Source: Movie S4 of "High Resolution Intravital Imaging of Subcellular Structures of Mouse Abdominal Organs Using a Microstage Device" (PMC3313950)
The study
The authors built a small metal support, the "microstage", which holds part of an abdominal organ slightly raised above the body of a living, anaesthetised mouse. They image the organ with an upright laser scanning microscope and a thin stick-type water-immersion objective (27x, 0.67 NA), and test how the device deals with motion from breathing and heartbeat.

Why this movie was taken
It shows the liver of a GFP-LC3 transgenic mouse on the microstage, in a single focal plane. Left, green: liver cells expressing GFP-LC3, a reporter of autophagic membranes (phagophores and autophagosomes). Right, red: vasculature of the same field, labelled by an intravenous near-infrared AngioSense probe. The original recording was scanned at 0.9 Hz for about 53 s. Frames with streak artefacts were removed, the rest were aligned with StackReg in ImageJ, and the edges were cropped, so the 35 remaining frames are not all evenly spaced in time. No clock is printed. Scale bar 20 µm.

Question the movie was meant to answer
After frame selection and alignment, how steady is the tissue from frame to frame, and what detail can be followed in the cells and vessels?

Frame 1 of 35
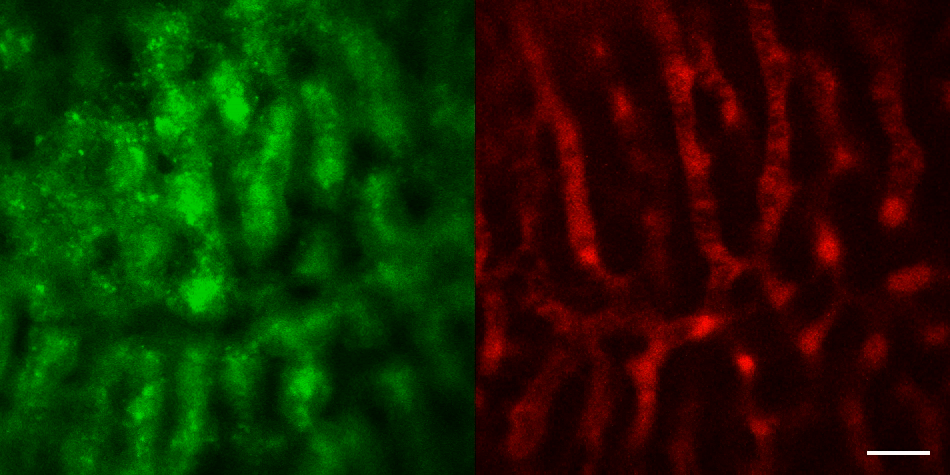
This is living liver, in which plates of hepatocytes are bathed by blood in sinusoids, the narrow, leaky capillaries that carry mixed portal and arterial blood toward the central vein. GFP-LC3 is normally spread through the hepatocyte cytoplasm. When autophagy starts, LC3 is lipidated onto phagophores and autophagosomes, so puncta mark those membranes, although one frame cannot separate rapid formation from slow clearance. AngioSense stays largely in the plasma, so it outlines the vessel lumen while blood cells exclude it. The experiment asks whether, despite breathing and heartbeat, the microstage holds the tissue steady enough to follow these structures.

At this moment the liver is perfused: plasma probe fills long, roughly parallel sinusoids about 6–8 µm wide, several joining a vessel that crosses their lower ends. Dark bands across these sinusoids are probably red cells passing nearly in single file, but flow and its direction need later frames. Brighter spots may be vessels turning through the focal plane, or Kupffer cells that have taken up probe. The hepatocytes between them show diffuse GFP-LC3 with fine puncta, densest in the upper-left group of cells, suggesting some autophagic membrane is present. The larger bright patches are too coarse to be single autophagosomes.

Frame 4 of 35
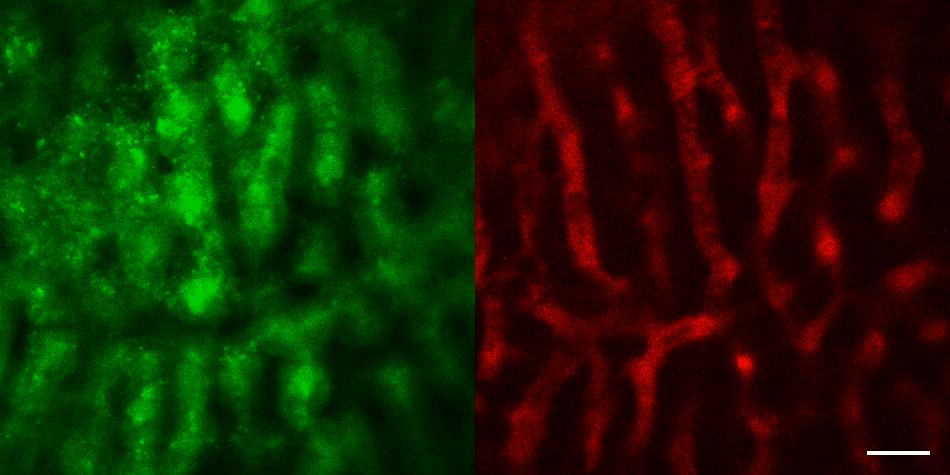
Blood cells are moving through the sinusoids while the hepatocyte plates around them hold their place. The dark, probe-excluding bands in the middle and right-hand long sinusoids are rearranged in every frame, and by now the right one is filled more evenly with plasma probe. This supports flow, but scans are at least about 1.1 s apart, and red cells in mouse sinusoids typically travel far enough in that time to be replaced, so direction cannot be read. The left sinusoid's pattern, by contrast, barely changed between the first two scans, so its blood may briefly have been slow. Because cells move during the scan, band shape need not show single-file passage, as I suggested earlier.

The bright spot at the lower end of the left sinusoid dims without vanishing, so plasma at a bend and a probe-loaded Kupffer cell both remain possible there. The short link between the middle and right sinusoids also dims, while a side branch higher up becomes clearer. This scan is the first kept after a jolt that tore the scan before it in the companion unaligned recording (Movie S2), and its upper part is still slightly displaced. A depth shift as the tissue recoils, probably from a breath, therefore explains these changes better than vessels opening or closing.

The GFP-LC3 patches and puncta-rich cells keep their arrangement, with no clear autophagic change over these few seconds.

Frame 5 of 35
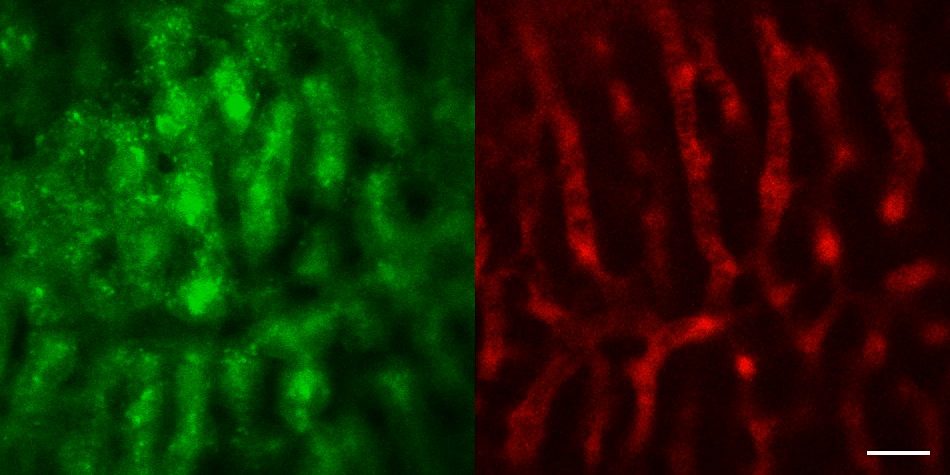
Blood keeps passing through these sinusoids, replacing their cells and plasma between scans. In the left sinusoid, two dark bands about 7 µm apart now lie just above a brighter plasma-filled stretch. In the upper middle sinusoid, probe signal edges a darker core, as expected when red cells travel centrally with a thin plasma layer along the wall. The right sinusoid's filling shifts too, but no cell can be matched across frames, so speed and direction stay unreadable.

The short link between the middle and right sinusoids faintly returns, and the arched branch off the right sinusoid becomes more continuous. Such quick reversal, as the tissue settles after its jolt, fits a small focus shift, perhaps with passing blood cells, better than a vessel closing. A dark gap lies beneath the crossing vessel where it branches; it has been there since the first frame and is only slightly darker now, so it is probably a tip of tissue between two branches.

The hepatocyte plates stay in register and their GFP-LC3 pattern persists; small changes in individual puncta cannot be separated from focus.

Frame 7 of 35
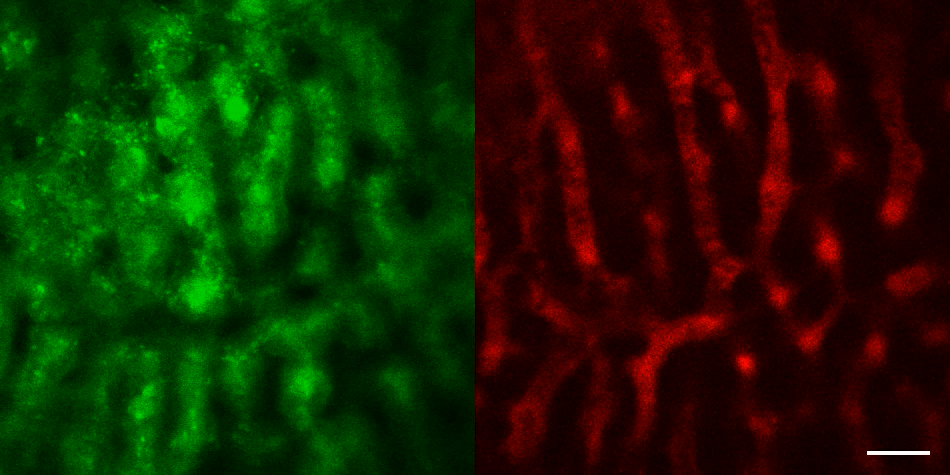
Blood cells keep turning over inside the sinusoids. The two dark bands in the left sinusoid are no longer recognisable. In the middle sinusoid, small probe-ringed dark cores stood out near its upper part for one frame and were gone by the next, while another dark core outlined by plasma now sits at its lower end. These are probably red cells. The cores and stripes look narrower than a mouse red cell (about 6 µm), perhaps because cells are tilted or move during the line-by-line scan, so spacing cannot give a cell count or speed.

The dark gap beneath the crossing vessel has stayed in place, again favouring a stable tissue tip between two branches. The link between the middle and right sinusoids cleared briefly, then faded, as the side branch off the middle one sharpened; these opposite changes still suit a slight focus shift.

The hepatocyte plates and GFP-LC3 pattern hold, with no clear autophagic change.

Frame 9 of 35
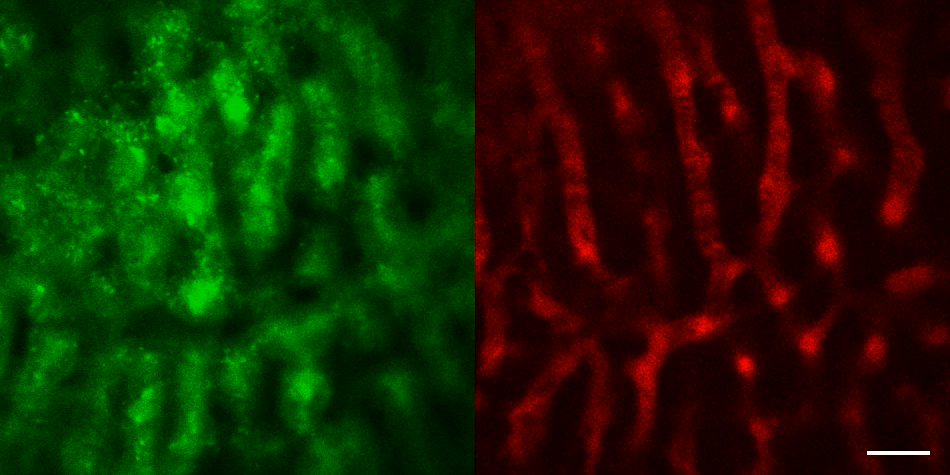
Blood cells keep streaming through the sinusoids. The middle one now carries a ladder of dark bars a few micrometres apart, with similar bars in the left sinusoid and the small side branch. These bars are probably red cells in plasma. They may look thin because the cells lie edge-on across the lumen, or because they move while each scan is built line by line; bar shape alone cannot separate these, so flow direction stays unknown.

The dark core at the lower end of the middle sinusoid stayed in place for one more frame, then the junction filled with probe. A cell may have paused there briefly, though two cells in succession would look the same.

The gap beneath the crossing vessel remains and looks broader as the left part of that vessel dims, with the branches below it now joined in a clear arch. This supports a tissue tip, with slight focus change.

The hepatocyte plates stay in register, and their GFP-LC3 pattern shows no clear autophagic change.

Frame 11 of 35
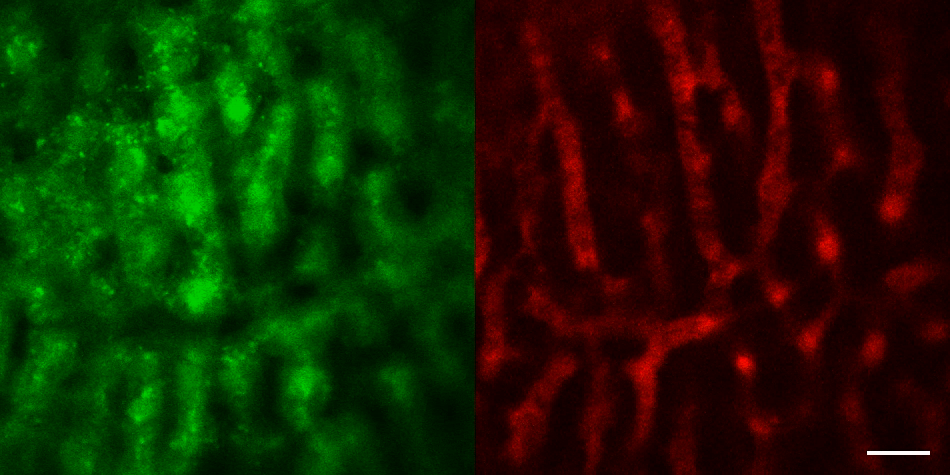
The tissue plane has probably shifted slightly in depth, exposing a different set of connections in the same sinusoid network. The side branch now visibly joins the middle sinusoid through a plasma-filled bridge, while the arched branch off the right sinusoid weakens at its connection. The left sinusoid's upper continuation sharpens, the left part of the crossing vessel fills, and the arch joining the branches below it disappears, although the tissue gap beneath it stays. Most of this changes across a jolt that tore the preceding scan in the companion unaligned recording (Movie S2), and the upper part of this scan is still displaced by about 1 µm. Recoil after that jolt, probably a breath, explains such opposite changes better than local vessel constriction.

Blood still turns over: the middle sinusoid's ladder has been replaced by fewer, differently placed bars, and the left one fills more evenly. A small dark core near its lower end lasted for two frames before disappearing, perhaps a briefly slowed cell or successive cells. In the far-right vessel a plasma-rich stretch creeps a few micrometres away from the bright lower end, the first sign of slow flow there.

The hepatocyte plates stay nearly in register, with no clear GFP-LC3 response.

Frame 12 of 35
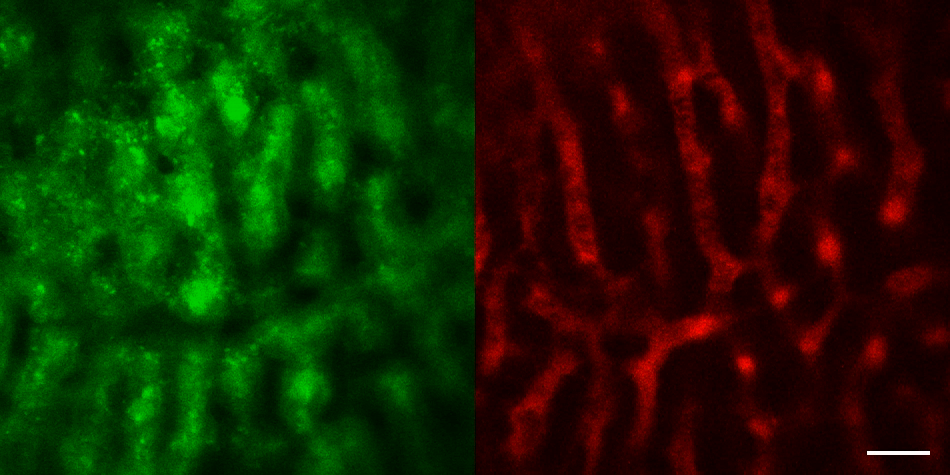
The liver has probably moved partly back in depth, as expected if it recoils after each jolt. The arched branch rejoins the right sinusoid, the upper part of the left sinusoid blurs, and the left part of the crossing vessel dims, reversing much of the last change in about 1.1 s. The side branch keeps a thinner bridge to the middle sinusoid, and the lower branches only partly rejoin, so the return is incomplete. Blood also turns over: small dark cores ringed by plasma replace the bars in the upper middle sinusoid. In the far-right vessel the plasma-rich stretch has crept about 3 µm further from the bright lower end.

The hepatocytes' puncta-rich cluster and bright patches remain recognisable, while puncta near the upper-left edge soften. Because vessels there blur too, this is probably defocus rather than autophagosome clearance. A rounded void about 5–6 µm wide beside the bright hepatocytes lacks GFP-LC3 but holds a faint spot of plasma probe of the same outline. It is therefore probably a small sinusoid passing steeply near the focal plane, rather than a droplet inside a cell.

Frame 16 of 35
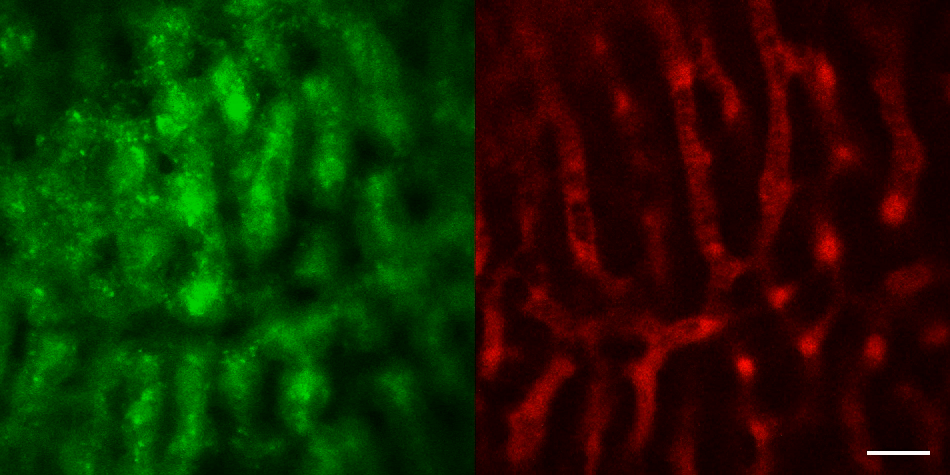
Blood keeps flowing while its cells become easier to pick out against plasma. In the lower left sinusoid, two small dark cores appear, blur together, then give way to one clear, probe-ringed core about 5 µm wide and up to 10 µm long. It nearly fills the lumen, so it may be two or more overlapping red cells, or a leukocyte, which often slows and deforms in sinusoids. Its neighbourhood stays dark over several retained scans, suggesting a slow cell, but successive cells would look similar. The right arm of the crossing vessel now also carries dark cores edged by plasma, so blood cells probably enter this junction too.

The far-right vessel flows slowly enough to follow: its plasma-rich stretch creeps another 3–4 µm over two scans, about 1.5 µm/s away from the bright lower end, before it is lost. The bridge to the side branch and the link between the middle and right sinusoids stay faint throughout, so no large depth change is evident.

The hepatocytes' puncta-rich cluster and round void persist in place. The void is therefore a stable feature rather than a passing cell, and autophagy shows no clear change.

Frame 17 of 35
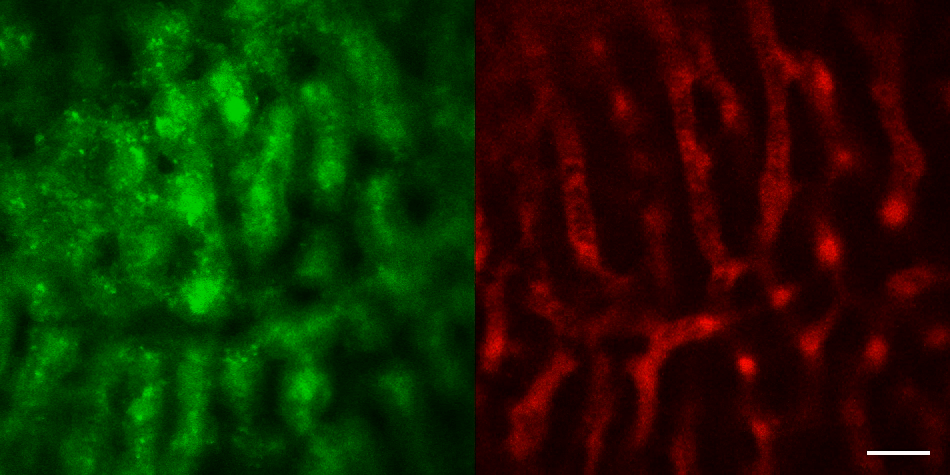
Blood has cleared the conspicuous dark core from the lower left sinusoid within about 1.1 s: where it sat, plasma probe now mixes with thin dark bars, with a further dark bar higher up. Whatever made the core was therefore not firmly attached there. A red-cell cluster or a briefly slowed leukocyte moving on fits equally well, since no displaced cell can be matched. The cores in the right arm of the crossing vessel have also gone, leaving more even plasma signal and showing turnover there too.

The bridge to the side branch and the link between the middle and right sinusoids change little, so this turnover is of blood, not of the plane being viewed. The right sinusoid keeps its wider segment while its contents change, so this width is probably vessel geometry, perhaps a branch point, rather than a passing cell.

The hepatocyte plates, puncta-rich cluster and round void hold their places, with no clear GFP-LC3 change.

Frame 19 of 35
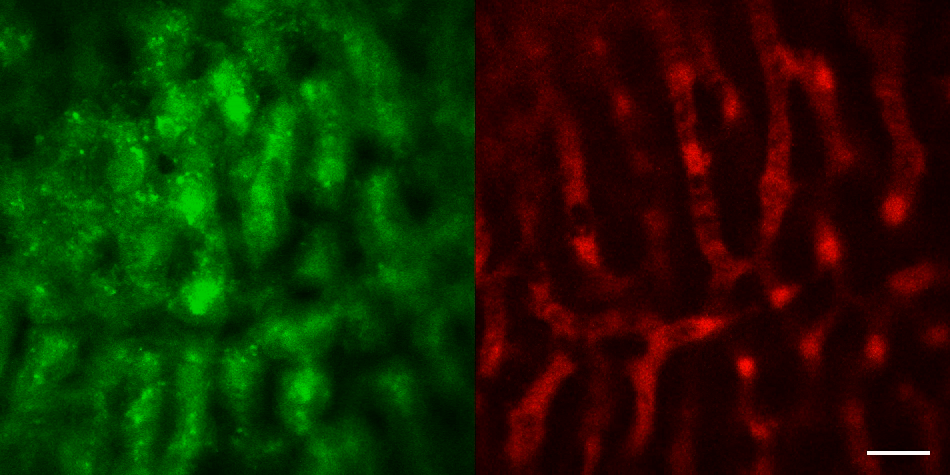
Blood cells and plasma are passing through the sinusoids in separate stretches. In the lower left sinusoid, a round, probe-ringed core about 5 µm wide appears above the plasma at the vessel's lower end. One scan later, about 1.1 s, a larger dark core sits about 7–8 µm higher, nearly spanning the vessel above a bright plasma plug. The plasma stretch above it has moved by a similar distance, so the whole blood column has probably advanced together, at about 7 µm/s, away from the vessel's lower end. That is far slower than typical flow in mouse sinusoids. Two successive cells remain possible, so one step does not settle the direction. The middle sinusoid shows the same separation, with dark cores and bars flanking a plasma-rich segment, but no shift can be matched there.

The arched branch off the right sinusoid and the crossing vessel sharpen together, suiting a small depth shift. The hepatocytes' puncta-rich cluster and round void hold, with no clear GFP-LC3 change.

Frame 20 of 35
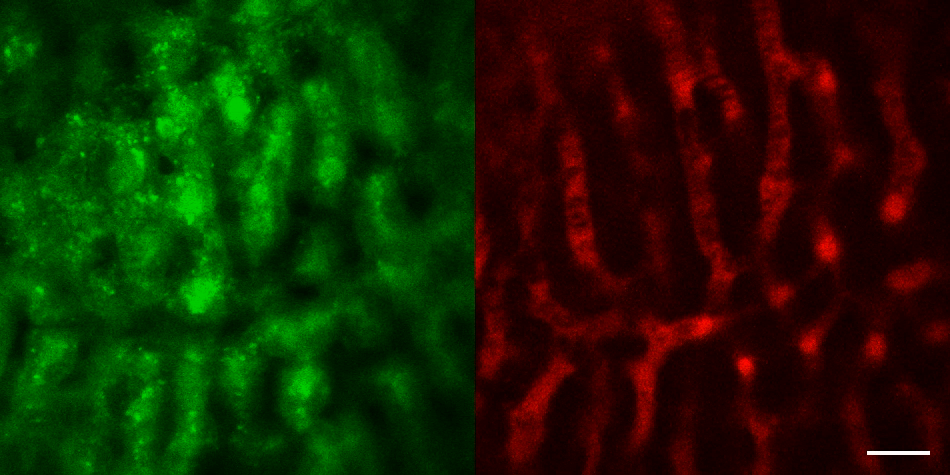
Blood has been rearranged again in the sinusoids over the roughly 2.2 s since the last retained scan. In the lower left sinusoid, the core that nearly spanned the lumen has given way to a few thin dark bars with probe between them, at almost the same level. A column still climbing at its previous pace would have gone some 15 µm further, so either its flow has slowed or other red cells have replaced it; one weak match cannot decide. In the middle sinusoid, the plasma plug has gone, and a dark, faintly rimmed stretch about 6 by 7 µm lies just below the side-branch junction, probably one or more red cells.

The side branch again joins the middle sinusoid, now with dark bars across the bridge, so this connection probably carries blood cells as well as plasma. The link between the middle and right sinusoids fades at the same time. A torn scan lies between these frames in the companion unaligned recording, so a small depth shift after a jolt suits both changes.

The hepatocytes' puncta-rich cluster and round void stay in place, with no clear GFP-LC3 change.

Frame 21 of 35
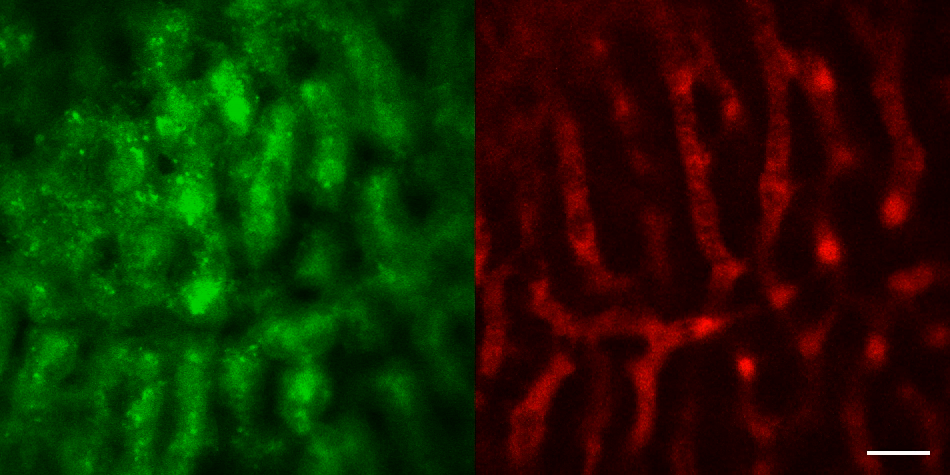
Blood has moved on again, and plasma probe now fills the middle sinusoid where a dark stretch lay just below the side-branch junction. That stretch was therefore passing cells rather than a narrowed or blocked vessel. Lower in the same sinusoid, a faint oval core about 6 µm wide is edged by probe, probably a red cell.

In the lower left sinusoid, the thin bars have merged or been replaced by one small dark core above a bright plasma plug, only a few micrometres from where they were. Dark cores keep recurring here between spells of plasma filling. This could mean cells slow at this spot, or that a wall cell bulging into the lumen drifts in and out of focus; the frames cannot separate these.

The bars on the side-branch bridge are gone and the bridge is weaker, while the crossing vessel fills more evenly, which again suits a slight depth shift plus blood turnover. The hepatocytes' puncta-rich cluster and round void hold, with no clear GFP-LC3 change.

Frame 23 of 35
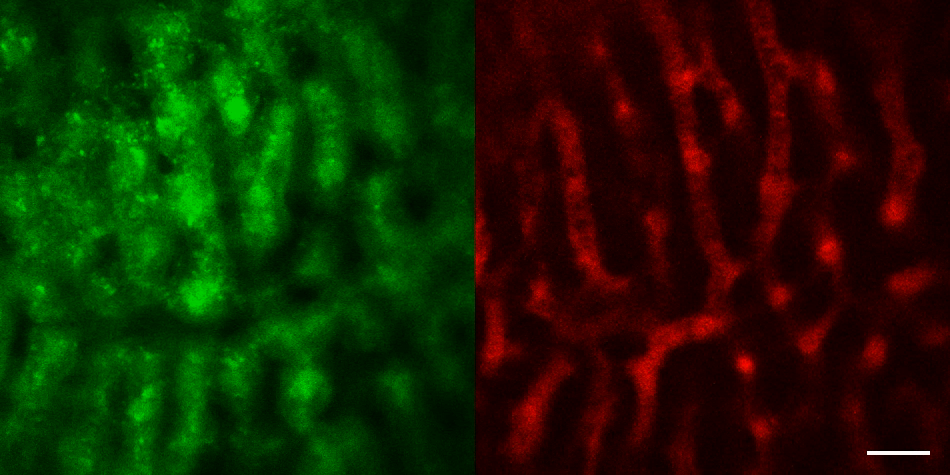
Blood in the left sinusoid has slowed to a creep. For the first time the same pattern of dark cells and plasma carries over from scan to scan, moving only about 1.6 µm in one scan and 2 µm over the next 2.2 s, roughly 1 µm/s, away from the vessel's lower end. The lower end of the vessel stays put, so this is blood moving, not tissue. The middle and right sinusoids still change their contents completely between scans, so the slowing is local. A cell lodged upstream or downstream, a contracting wall cell or a local pressure change could cause it; nothing here reports which.

Meanwhile the liver has probably moved to a neighbouring depth across another jolt. The left sinusoid's upper end now curves over in a plasma-filled arch and the short vessel between it and the middle sinusoid sharpens, while the left part of the crossing vessel fades.

The hepatocytes' puncta shift in prominence, probably because of the new optical section rather than altered autophagy. The round void narrows slightly and its faint plasma spot dims, as a small vessel leaving the focal plane would.

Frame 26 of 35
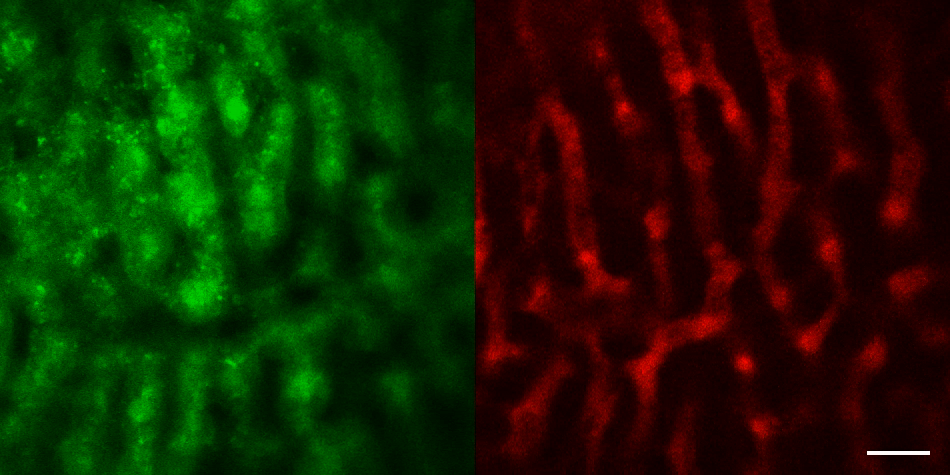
Blood in the left sinusoid keeps creeping in the same direction, its recognisable bars and plasma bands advancing only about 3 µm in the 4.5 s since frame 23, less than 1 µm/s. New dark cells follow from the lower end, so the column is nearly stalled rather than emptied. The bright spot at that end stays put, suggesting a bend or, less surely, a probe-loaded wall cell. Elsewhere blood still turns over: a dark core in a lower-left vessel lasts one scan.

The liver has probably drifted further in depth, again across a jolt, so the section now passes along vessels it had cut across. The right sinusoid's lower end joins a formerly isolated plasma spot, and the farther branch beyond it also strengthens. This supports my early idea that many bright spots are vessels turning through the plane, rather than Kupffer cells. The side branch and the short vessel beside the left sinusoid lengthen too.

The hepatocytes keep their lateral positions. Their round void grows smaller and less distinct while its plasma spot fades into the surrounding tissue level, again suiting a small vessel, and other GFP-LC3 puncta stand out, as a new depth would produce without any autophagic response.

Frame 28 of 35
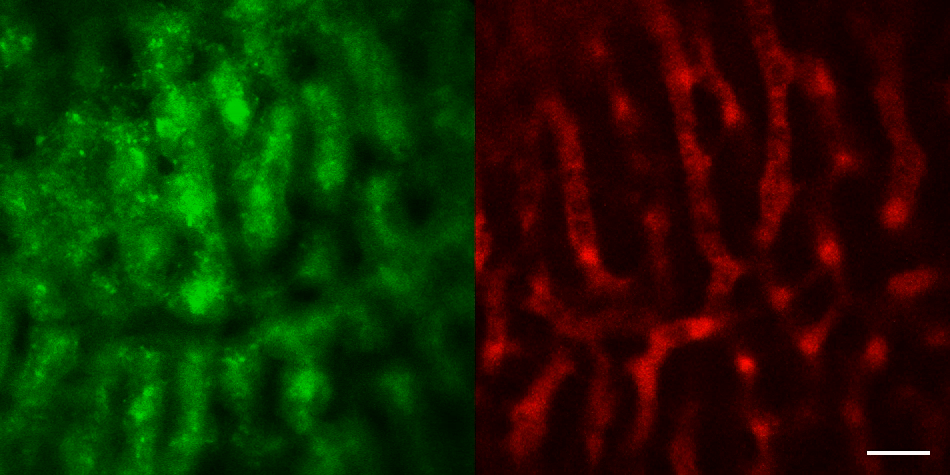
The liver is probably moving back through the focal plane, since much of the last drift reverses, mainly across the roughly 3.3 s before this scan. The right sinusoid's lower connection to the nearby plasma spot thins, then is almost lost, and the side branch off the middle sinusoid shortens again. Meanwhile the middle sinusoid's lower half and the left part of the crossing vessel regain plasma signal. Because the spot keeps its place and stays bright after losing its connection, it is probably that vessel passing steeply through the section, not a vessel that has closed.

The hepatocytes support this: their round void is darker again at its old position beside the bright cells, with its faint plasma spot back inside it. Puncta change prominence with it, so no autophagic response is evident.

Dark cores, probably red cells, are distinct again in the left and right sinusoids, so their earlier smoothing was at least partly defocus. In the left sinusoid they are the same slowly creeping column, about 2 µm further from the lower end after 4.4 s, near 0.5 µm/s. That creep continued forward while the depth shift reversed, so focus cannot have produced it. The right sinusoid's contents still change between scans.

